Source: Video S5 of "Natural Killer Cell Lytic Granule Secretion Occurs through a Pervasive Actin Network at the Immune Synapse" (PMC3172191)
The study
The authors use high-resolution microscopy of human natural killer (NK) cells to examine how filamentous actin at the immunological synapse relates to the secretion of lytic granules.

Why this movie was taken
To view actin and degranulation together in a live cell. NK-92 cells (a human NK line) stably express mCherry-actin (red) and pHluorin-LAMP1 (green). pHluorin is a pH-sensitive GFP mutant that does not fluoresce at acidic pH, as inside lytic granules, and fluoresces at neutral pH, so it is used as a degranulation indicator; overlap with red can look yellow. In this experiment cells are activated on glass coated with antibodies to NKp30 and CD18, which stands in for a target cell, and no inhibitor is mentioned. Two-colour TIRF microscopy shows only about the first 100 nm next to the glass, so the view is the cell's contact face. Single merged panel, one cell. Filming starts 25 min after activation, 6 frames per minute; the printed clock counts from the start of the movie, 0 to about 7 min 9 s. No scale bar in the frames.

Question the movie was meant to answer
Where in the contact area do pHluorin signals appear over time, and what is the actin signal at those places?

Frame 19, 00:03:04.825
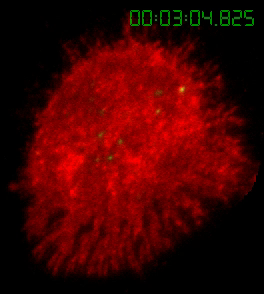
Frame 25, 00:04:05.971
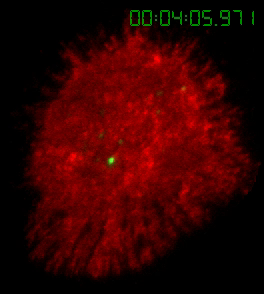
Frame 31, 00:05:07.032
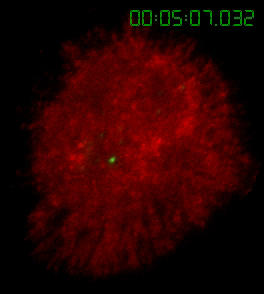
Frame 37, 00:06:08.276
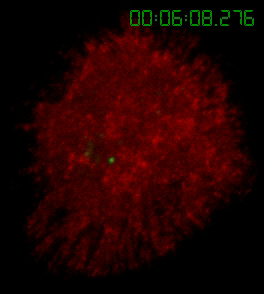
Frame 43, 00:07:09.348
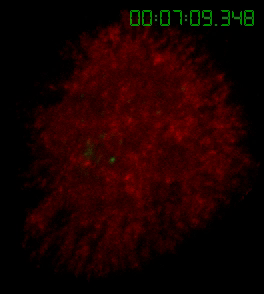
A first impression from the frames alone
A diffuse LAMP1 pool gathers gradually beside the fusion site while other LAMP1 spots fade. A faint haze first seen around 4:06 becomes an elongated cluster by 5:47 and persists to 7:09. It gains signal while older spots and the fusion spot lose it, so bleaching alone cannot explain it; better focus at 5:47 sharpens it, but it remains later. It starts within a minute of the nearby jump and has no sharp onset. Inference: LAMP1 released to the surface may be captured in an endocytic zone, or non-acidic endosomes or fresh granule precursors may be assembling near the glass. This could be a retrieval site next to a release site, which the background does not describe.

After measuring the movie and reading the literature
LAMP1 patch brightens beside an earlier granule release
In one killer cell, about 50 seconds after a granule released its contents, a patch carrying the granule protein LAMP1 began to brighten about 3 micrometres away; the release spot faded at about the rate expected from bleaching, so nothing shows that released LAMP1 was recaptured, and what the patch is remains untested.

Tests that would settle the cause could not be run: there is no endocytic, Golgi or centrosome marker, no acid pulse, no photoconversion and no second cell. Everything below is 1 patch after 1 large fusion in 1 cell.

When an NK cell releases a lytic granule, granule membrane proteins are left at the surface and must be retrieved or replaced. The first reader saw a dim pHluorin-LAMP1 patch gather near a bright fusion and proposed that released LAMP1 was being captured.

The patch is real. Green there was 3.0 +/- 0.2 in frames 17-25, 5.05 in frame 26 and 11-14 late. Of 269 overlapping interior blocks, the five largest gains all cover it. Its clear onset, about 50 s after the fusion, comes without a focus change. The near-doubling at frame 35 does coincide with one, so the whole rise is not accumulation. The place was already among the greener parts of the contact from the first frame, and actin was dense there only early on.

Capture of LAMP1 from this fusion is not supported. The fusion spot fades at 0.0086/s; three older spots, earlier in the movie, faded at 0.0079-0.0084/s. Bleaching can therefore account for the loss. Evidence on the other side: in the fusion spot's own frames the older spots faded more slowly, though near the noise floor; the uncorrected patch gain is only 0.32-0.39 of the fusion spot's loss; and display scaling is unknown. A minor transfer is not excluded. The absence of a green bridge is weak evidence, since dilute LAMP1 would not show.

I favour, at about 55%, a non-acidic internal LAMP1 compartment entering or condensing within the thin illuminated layer. Less-bleached membrane from above could brighten while the rest fades. This is inference: the compartment's identity and its link to the fusion are untested. LAMP1 gathering from many older fusions, small dim granules, and optical effects remain possible.

The paper does not describe the patch in the passages I read. Fig 3C stops before it appears, and Figs S5, S6 and S7 do not show it. Videos S3 and S4 cannot test it.

The nearest opened paper is a review describing a stable central cluster of LAMP-1 release and uptake in NK cells; the original was not accessible. What is left as new is a single time course. It mainly warns that not every pHluorin-LAMP1 signal in TIRF need be a fusion event.

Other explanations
1. Capture of LAMP1 from this fusion in a nearby endocytic zone (first reader), about 12%. For: timing and place; internalisation of LAMP-1 at a central cluster is reported in NK cells. Against: bleaching-like decay; on the line to the patch green falls to 2.2-3.0 midway. The missing bridge is weak evidence: that trough is slightly above the opposite side (1.5-2.2), and dilute surface LAMP1 would be invisible.
2. LAMP1 from many older fusions or diffuse surface LAMP1 gathering in an internalisation zone, about 15%. For: the place was green-rich from frame 1. Against: surface LAMP1 had been bleaching for four minutes.
3. Small, dim or partly neutralised granules fusing or sitting in the patch, about 10%. For: a bright sub-spot appears in frames 35-38. Against: no spot-like steps seen in frames 26-33.
4. Focus, autofluorescence or display effects alone, about 8%. Focus explains part of frame 35, not frame 26; autofluorescence is untestable in a merged movie.

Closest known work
Nearest opened: PMC5241346 (review), which describes Liu et al. 2009 (PMC2740634, tried, not in the open collection): in NK cells on bilayers, LAMP-1 exocytosis and internalisation both occur in a large, spatially stable cluster at the synapse centre. Same: a lasting LAMP1 zone close to release. Differs: different probe and surface. Left as new: one time course of one patch brightening after one fusion, with its cause unknown.
PMC9088006 (opened): NK cells take back LAMP1, granzyme B and Munc13-4; Rab11 endosomes are not tightly associated with NK synapses, which counts somewhat against a recycling endosome.
PMC11844255 (opened, passages): Golgi associates with granule convergence to the MTOC in NK cells; no pHluorin patch in those passages.
PMC8330931 (opened, passages): raised lipid order stays at fusion sites for 5 min, and it cites this source for prolonged patches of granule membrane protein.
PMC5835143 (opened, passages): LAMP1-pHluorin degranulation in NK92; no such patch in those passages.

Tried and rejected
First automatic window for the fusion spot missed it; its fusion numbers are unused; redone at (112,160). Old spots in frames 26-43 (0.0076, 0.0027, 0.0020, -0.0025/s) were not used as the bleaching reference because they are near the noise floor and changed at the focus jump; this choice favours my reading, so it is stated. Rejected as sole cause of onset: drift, focus, bleed-through, local actin rise. No cloud spreading beyond about 12 px from the fusion in frames 21-26, but 10 s sampling could miss fast diffusion. The Video S4 search was inconclusive.

